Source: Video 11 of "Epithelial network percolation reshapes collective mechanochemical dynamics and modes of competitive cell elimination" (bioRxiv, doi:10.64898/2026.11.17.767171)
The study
The authors mix control MDCK epithelial cells (briefly treated with DMSO, washed; "DWO") with DNA-damaged MDCK cells (treated with mitomycin C for 1 h, washed; "MWO") in one monolayer, and use live imaging to study how the two populations interact over days.

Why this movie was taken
It gives a close view, at several heights, of one damaged cell in the late stage of co-culture, when control cells form a connected network around the remaining damaged cells. The control cells carry Lifeact-mCherry (orange, F-actin); the central damaged cell has no actin label, so it appears as a dark area in the orange channel. Nuclei are blue (CFP). Left panel: basal plane. Middle panel: middle plane. Right panel: phase contrast at the apical plane, with nuclei overlaid in blue. The printed clock runs from -51 to 120 min, about 3 min per frame; time 0 is a reference point chosen by the authors. Scale bar 10 µm.

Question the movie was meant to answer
How do the damaged cell and its control neighbours behave over time at each height of the monolayer?

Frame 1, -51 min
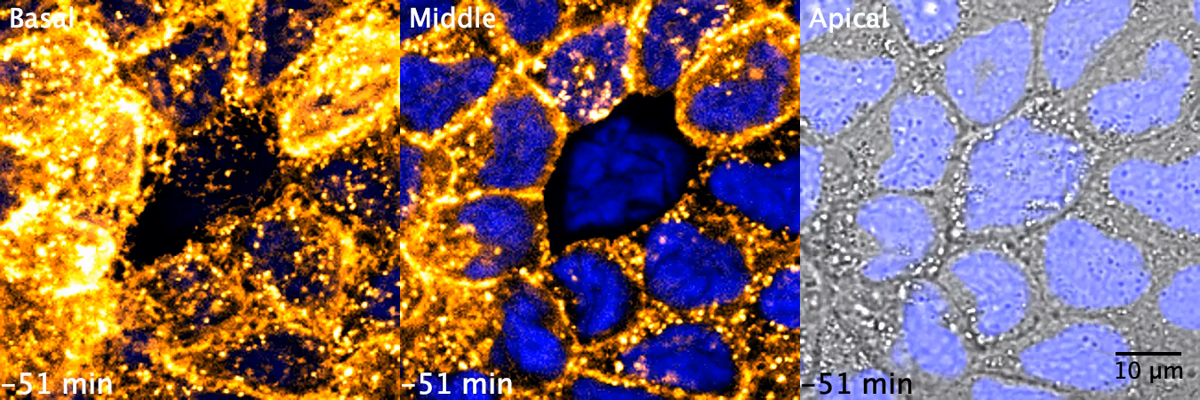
An MDCK monolayer is a sheet of epithelial cells held together by cadherin junctions tied to cortical actin, each cell also gripping the substrate at its base. Neighbours normally share the space by balancing tension, adhesion and basal crawling. Here one cell's DNA was crosslinked by mitomycin C, which in general blocks replication and often leaves cells arrested and enlarged. The experiment asks how this cell and its healthy neighbours treat each other, and whether that differs between base and top.

At this point the damaged cell is still a full member of the sheet. At mid-height it fills an angular, unlabelled gap bordered by control cells, and its nucleus, about 19 µm long, is larger than most around it and looks creased. In phase contrast it is neither rounded nor visibly shed.

The base is different. Only control cells carry Lifeact, so the fine strands and puncta lying within the damaged cell's footprint are probably thin protrusions that neighbours have pushed beneath it, though some puncta could be shed or engulfed material. They are densest toward the upper and right-hand neighbours, while the lower-left part of the footprint remains clear. The neighbours therefore appear to be contesting its substrate before its mid-level outline is lost; a single frame cannot show whether they are advancing.

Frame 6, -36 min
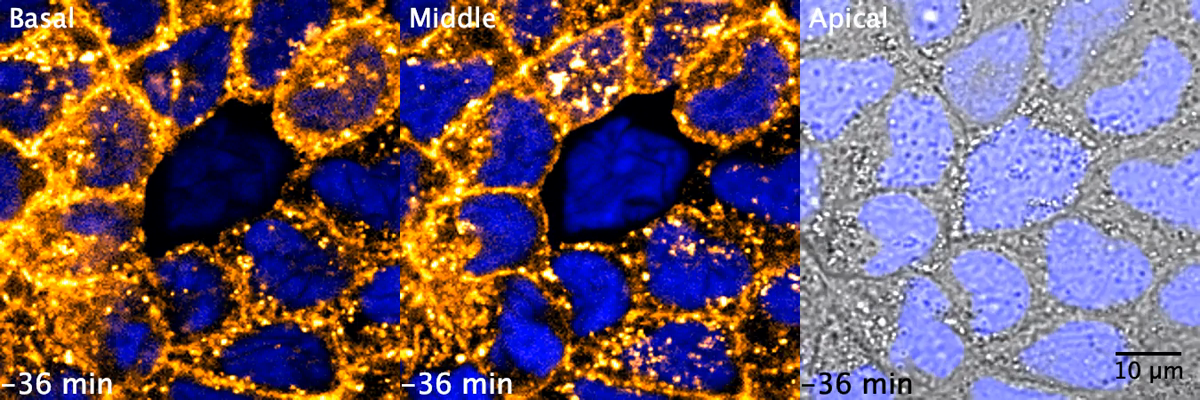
The damaged cell holds its place over these 15 minutes. At mid-height, its outline and junctional corners barely move, its large creased nucleus stays put, and the apical view shows no rounding or expulsion. At this level, adhesion and tension between it and its neighbours therefore appear close to balanced.

The apparent clearing of Lifeact strands from its base should not be read as neighbours retreating. Nuclei and cortical outlines emerge in all the control cells at once, so the basal optical section has probably shifted upward.

That shift is still informative. The strands vanish from the footprint and its ragged border becomes smooth as the section rises, while mid-height stays clear. This suggests the neighbours' protrusions occupy only a thin layer near the substrate, and it weakens the earlier alternative of engulfed material, which might also lie higher in the cell. Whether the neighbours advanced underneath during this interval cannot be judged.

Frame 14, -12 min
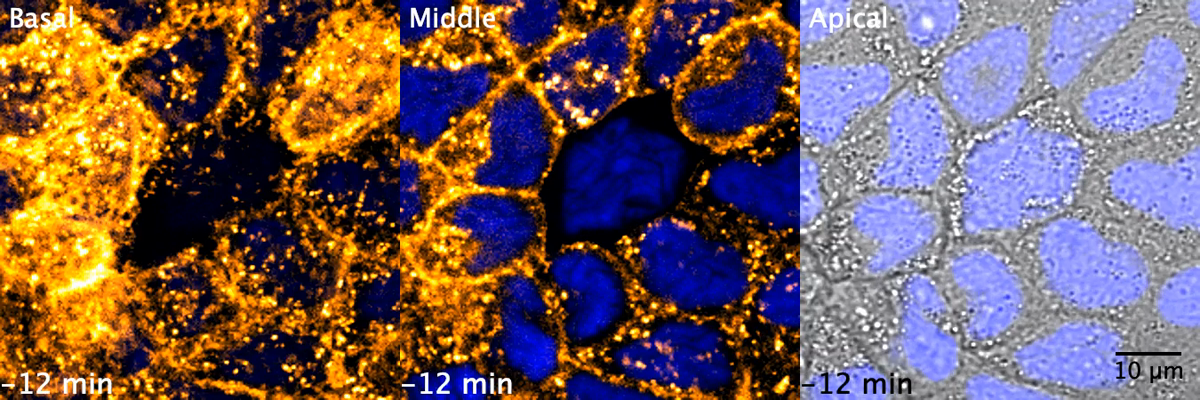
The neighbours still hold ground beneath the damaged cell, while at mid-height its territory is unchanged. Fine Lifeact strands and puncta return to its footprint late in the interval, again mostly toward the upper and right-hand neighbours, with the lower-left part clear. This is not a sudden invasion: nuclei fade from the basal view in nearly every cell as a dense basal actin texture appears, so the section has probably dropped back toward the substrate.

The return supports the idea of a thin basal layer of neighbour protrusions, probably cryptic lamellipodia or filopodia-like extensions, that persisted while out of view. The similar pattern before and after suggests slow or no net advance, though the changing depth prevents measurement.

Higher up, the angular junctional outline and large creased nucleus barely change, and the apical view shows no rounding. Any contest is therefore still confined to the base, with no sign of squeezing or extrusion.

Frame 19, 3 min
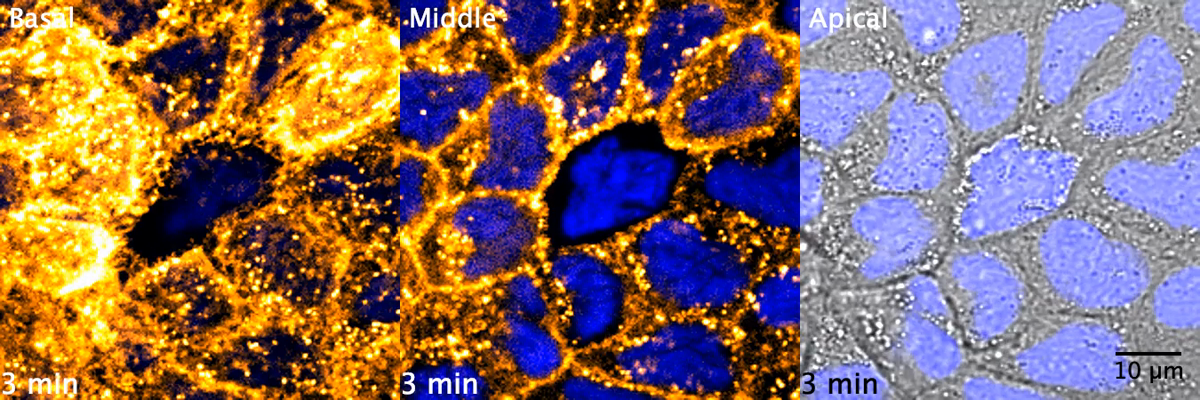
The damaged cell now loses its balance with its neighbours: it holds its territory until about -3 min, begins to narrow at 0 and loses nearly a quarter of its mid-height area by 3 min. The upper neighbours close in at both levels together, so the contest is no longer confined to the base. The mid-height gap is smaller but still broad; the basal footprint, already slimmer and slanted, also narrows.

Its nucleus becomes smaller and more angular. Between 0 and 3 min its mid-height area falls from about 217 to 175 µm² while CFP brightens by about a quarter, so the total CFP signal within the outline hardly changes. The same material packed into less space, by compression or early condensation, explains this better than a change in depth.

Lifeact strands still lie within the footprint, but up to 0 min they cover about as much of it as in the first frame, which was imaged at a similar depth. No clear basal advance therefore preceded the collapse. The damaged cell may be contracting, perhaps at the onset of apoptosis, or being squeezed after its adhesion gives way; its unlabelled actin leaves the driver unresolved. The nucleus is not fragmented, and the apical view shows no clear blebbing or expulsion.

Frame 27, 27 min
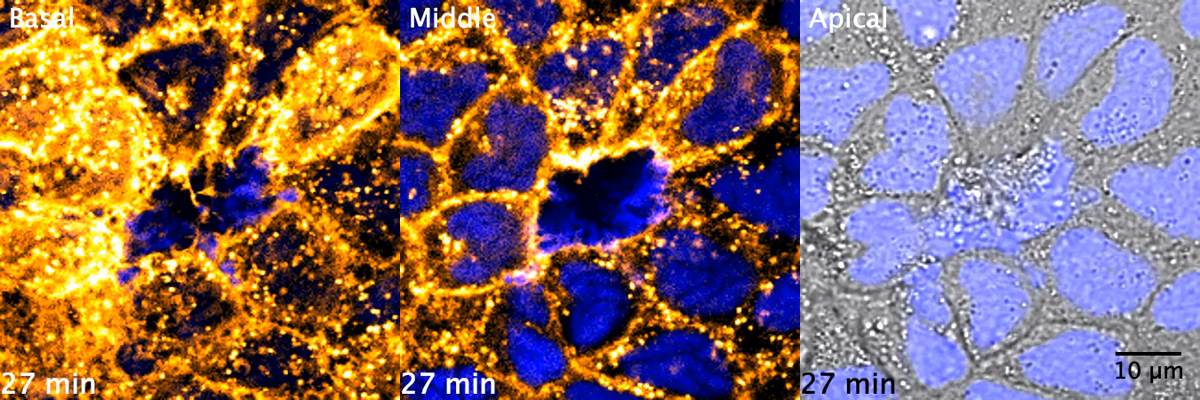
The damaged cell is now dying, most likely by apoptosis. Until 12 min it contracts into a compact, rounded body, its nucleus reduced to about two-thirds of its area at 0 min. By 15 min it blebs abruptly, and lobes push out between its neighbours so that its outline briefly widens again. CFP, until then confined to the nucleus, spreads into these lobes within about 3–6 min and leaves a dark centre. The nuclear barrier has therefore probably failed, although chromatin breaking up into the lobes could add to this. The apical surface turns rough and granular at the same time.

The control cells respond as it contracts, not only afterwards: the upper neighbours' mid-height border moves in from 0 min, and fine Lifeact spikes line the basal footprint by 6–15 min. Contraction and pursuit overlap, so their order does not show which drives which. In MDCK sheets, neighbours' edges also advance as caspase-3 rises in a dying cell (PMC7810754).

From 18 min, thin basal strands from above and below reach between the CFP-filled lobes, but they do not close the base. One lobe wedged between the lower neighbours breaks into small pieces by 21–27 min. At mid-height, Lifeact thickens along the upper neighbours' border by 24–27 min and forms a small inward point, probably a protrusive front with a partial contractile cable. The corpse still spans all three levels, so extrusion is not complete.

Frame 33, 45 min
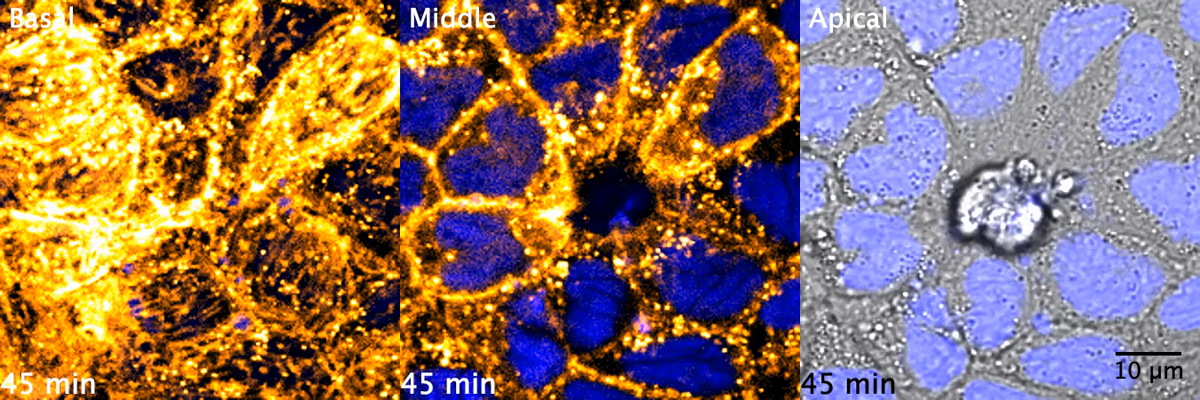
The neighbours now expel the dying cell apically while closing the epithelium beneath it. Its blebbed remains gather from 30 to 33 min, then abruptly become a rounded, refractile body at 36 min. The base, which stays well open until 33 min, collapses in step with this: the footprint is a slim band at 36 min, a remnant by 42 min and a Lifeact-rich seam by 45 min. The loss of the lobes that had filled the base probably lets the waiting fronts meet.

The upper control cells advance most, with Lifeact-rich fronts filling the space at base and mid-height. The bright focus at 39 min, where basal fronts meet, suggests crawling protrusions combined with local contraction; no complete actomyosin ring is visible. A mix of basal lamellipodia and discontinuous cables is known to close MDCK extrusion sites, base first (PMC7810754). A slightly deeper basal section may exaggerate the final seal here.

Mid-height lags behind. Its gap shrinks between 27 and 36 min, then hardly changes, at roughly 100 µm², while the base seals; its sharp outline turns into a diffuse, rounder pocket as the CFP-filled remains leave it. Small CFP-positive bodies remain around the seam, probably debris trapped between, or engulfed by, the neighbours.

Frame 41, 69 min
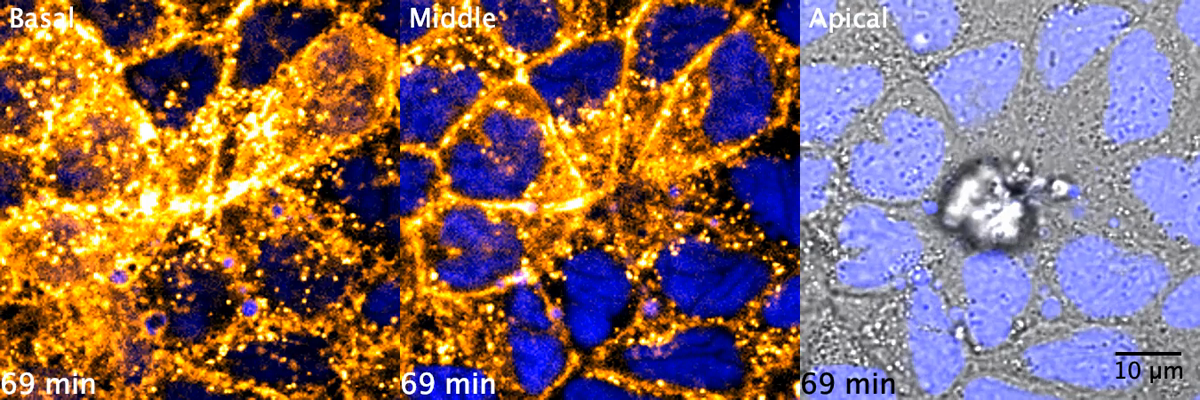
The neighbours now finish closing most of the epithelium from the bottom up. The base was already sealed at 45 min, but control cells still have to fill a mid-height gap about 11 µm across. It changes little until 48 min, drops to about half its area by 51 min, and leaves a small pocket by 57–60 min. By 66–69 min Lifeact spans most of it, with a dim, actin-poor strip left beside the meeting point. The refractile corpse stays overhead throughout. The CFP-positive streak inside the gap shrinks to a spot and fades, probably a last tail of the dying cell withdrawn upward or broken off.

The upper neighbours again contribute most, although the lower edge also moves in. Their borders extend and straighten toward one meeting point, while Lifeact stays concentrated along the left-hand border leading there. This suggests new junctions forming under tension, with no obvious contractile ring.

Small CFP-positive bodies persist around the lower neighbours, possibly engulfed fragments; one at 66 min already carries a crescent of Lifeact. The basal section rises by 69 min, so the lost basal actin texture is not disassembly.

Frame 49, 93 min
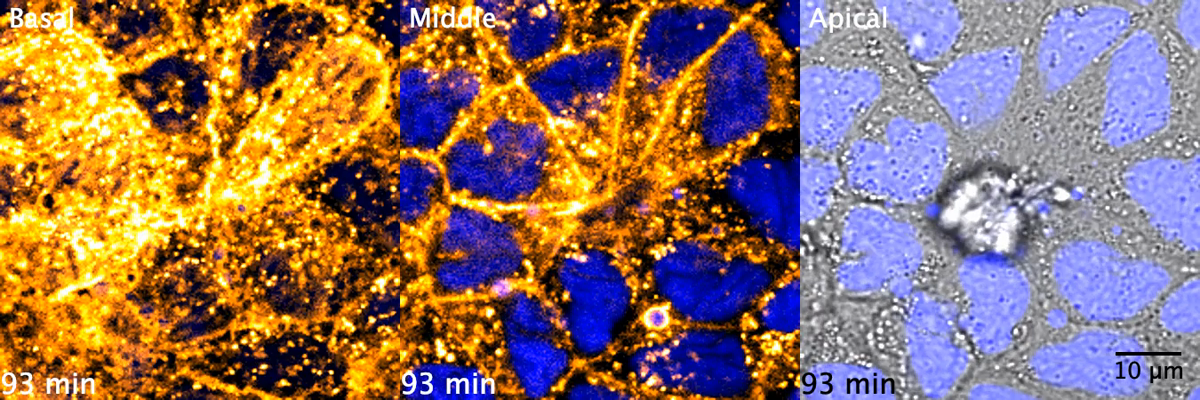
The control cells now maintain a base-sealed epithelium and probably begin clearing what the dying cell left behind. At mid-height they fill the last dim strip beside the meeting point by 72–81 min, but an actin-poor patch holding two faint CFP-positive bodies shows there again at 93 min. Either the new contact is still yielding at this level or the section has moved slightly toward the corpse; the base stays sealed. The refractile corpse barely moves, so it has been expelled but still appears to cling to the apical surface.

The clearest uptake-like event is at mid-height, beside a border among the lower-right neighbours. A small CFP-positive body there carries patchy Lifeact at 75–81 min, gains brighter Lifeact by 84–90 min, and is fully ringed by it at 93 min, about 4 µm across. Only control cells carry Lifeact, so a neighbour is building this coat, probably a phagocytic cup or an actin burst around an engulfed fragment. It is not unique: other bodies among the lower-left neighbours show thinner rims at 81–90 min. A single plane cannot prove full enclosure.

As the basal section drops at 72 and 81 min, fine actin bundles reappear, confirming that their earlier loss was not disassembly. Mid-height Lifeact at the meeting point brightens until about 81 min, then fades by 93 min, perhaps from easing tension, though focus could contribute.

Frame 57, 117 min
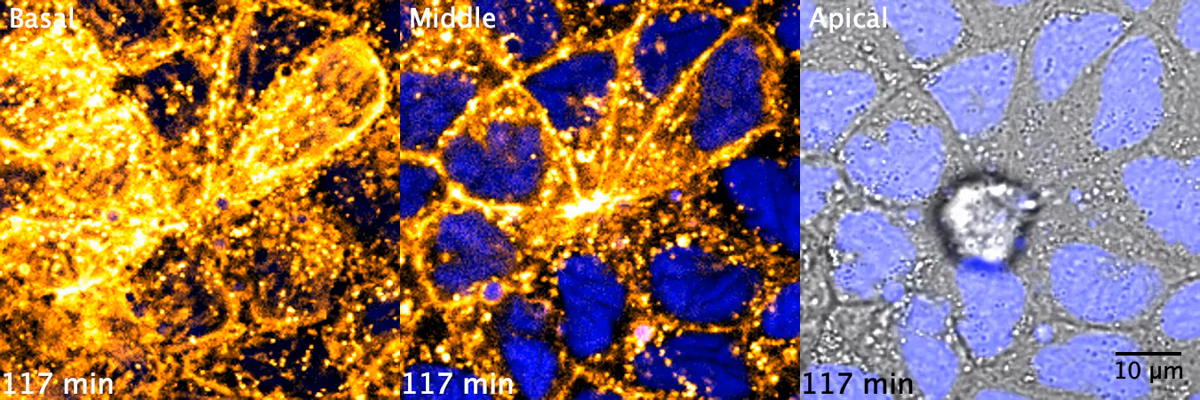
The control cells now reinforce the junction where they sealed the sheet. At mid-height, the actin-poor patch beside the meeting point is still visible at 96 min but is filled by 99 min and stays filled. The Lifeact focus at the meeting point strengthens from 99 to 117 min, with the upper neighbours' borders converging on it like spokes. This suggests a rosette-like vertex with concentrated junctional actin, probably under tension. A depth shift could contribute to the sudden change, but its persistence weakens the earlier idea that tension was simply easing.

The bright Lifeact ring around the small CFP-positive body is gone by 96 min, while the body remains. A weaker rim builds again from about 99 to 111 min, and actin overlaps the whole body strongly at 114–117 min. This fits repeated actin "flashes", described on phagosomes in other cells, more than one-step uptake, though drift in depth could mimic it. A second body, beside the lower-left neighbours, shows a clear Lifeact rim at 117 min, so several fragments are probably being handled.

Above the closed sheet, the corpse loses most of its side projection and becomes rounder by 117 min, yet remains in place, so it has been expelled but not cleared.

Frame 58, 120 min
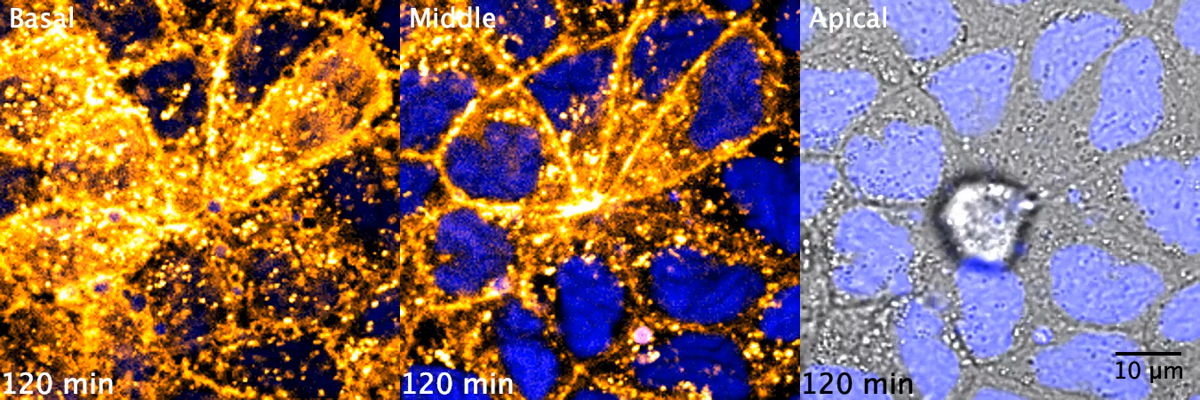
The control cells hold the repaired sheet essentially unchanged over these last 3 minutes. At mid-height, the upper neighbours' borders still converge on the Lifeact-rich vertex, supporting a stable junction rather than a passing actin burst. The refractile corpse stays on the apical surface, expelled but not cleared.

The basal actin bundles and bright bars give way to a more punctate texture while nuclei show more clearly, so the section has probably risen again; stress-fibre disassembly need not be invoked.

That shift helps locate the debris. Beside the lower-left neighbours, a CFP-positive body fades at mid-height as one appears at the matching basal position. It is probably the same fragment, lying low in the epithelium, within or between control cells, although real downward movement is possible. Lifeact still overlaps the lower-right body, consistent with continued handling by a neighbour. The dying cell has thus probably left in two ways: most expelled apically, and small fragments retained below for possible uptake.

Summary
An epithelial sheet stays sealed because its cells balance junctional tension, adhesion and grip on the substrate, and because neighbours close ranks when one cell dies. From -51 to about -3 min the DNA-damaged cell held an angular territory at mid-height, while sparse Lifeact strands, probably neighbours' protrusions, lay beneath it. From 0 min it contracted abruptly, its nucleus compacted, and its neighbours' borders moved in with it. It blebbed at 15 min, and nuclear CFP then spread into the blebs, indicating death, most likely apoptosis.

Thin basal strands from control cells reached between the blebs from 18 min, but the base stayed open until 33 min, then collapsed as the corpse became a rounded, refractile apical body at 36 min, and was sealed by 45 min. Mid-height closed later, mostly between 48 and 72 min, so closure ran from bottom to top. An actin-poor patch showed there again at 93–96 min, then the upper neighbours' borders converged on a Lifeact-rich vertex from 99 to 120 min. The corpse stayed on the apical surface, and small CFP-positive bodies, several with Lifeact rims, remained among the control cells.

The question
The movie answers this partly. It shows the sequence at each height clearly. At the base, Lifeact strands lie within the damaged cell's footprint early (-51 and -12 min), and control cells seal it by 45 min. At mid-height, the territory is stable until about -3 min, shrinks from 0 min, is still open by about 100 µm² at 45 min, and is filled by about 72 min apart from the brief patch at 93–96 min. Apically, little changes until blebbing at 15 min; an expelled corpse is present from 36 min. Base-first closure by lamellipodia, then closure higher up, is known for apoptotic extrusion in MDCK sheets (PMC7810754).

The cause is not settled. Neighbours may have triggered death by undermining or squeezing the cell, or simply responded to it; contraction and neighbour advance overlap in time. The damaged cell's actin is unlabelled, basal focus drifts, no death marker is used, and this is one cell.

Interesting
1. Neighbours' actin lies beneath the damaged cell at least 50 min before it shrinks, yet covers about the same share of its footprint (roughly 11%) at -51 and 0 min, at similar depth. Long arms like those beneath damaged cells in Videos 8 and 10 are not seen. The strands could weaken adhesion without advancing, or be incidental. Presence: fairly confident; causal role: low. Test: inhibit Rac or Arp2/3 in control cells only, with focus-stabilised basal imaging and a caspase reporter in damaged cells.

2. A CFP-positive body gains a Lifeact ring at 84–93 min, loses it by 96 min, regains a weak rim from about 99 min and is overlapped by actin at 114–120 min; other bodies are rimmed at 81–90 and 117 min. This suggests epithelial uptake of fragments with repeated actin flashes. Confidence: moderate for the rings, low for flashing. Test: fast z-stacks with phosphoinositide and acidification reporters, and MERTK or Rac1 inhibition.

3. Closure is lopsided: the upper neighbours advance most and end in a rosette-like vertex, without a complete actin ring. Crawling may dominate, leaving stored tension. Confidence: moderate, because weaker Lifeact in the lower neighbours could hide their share. Test: label all membranes and myosin, laser-cut the converging borders, and follow whether the vertex resolves.

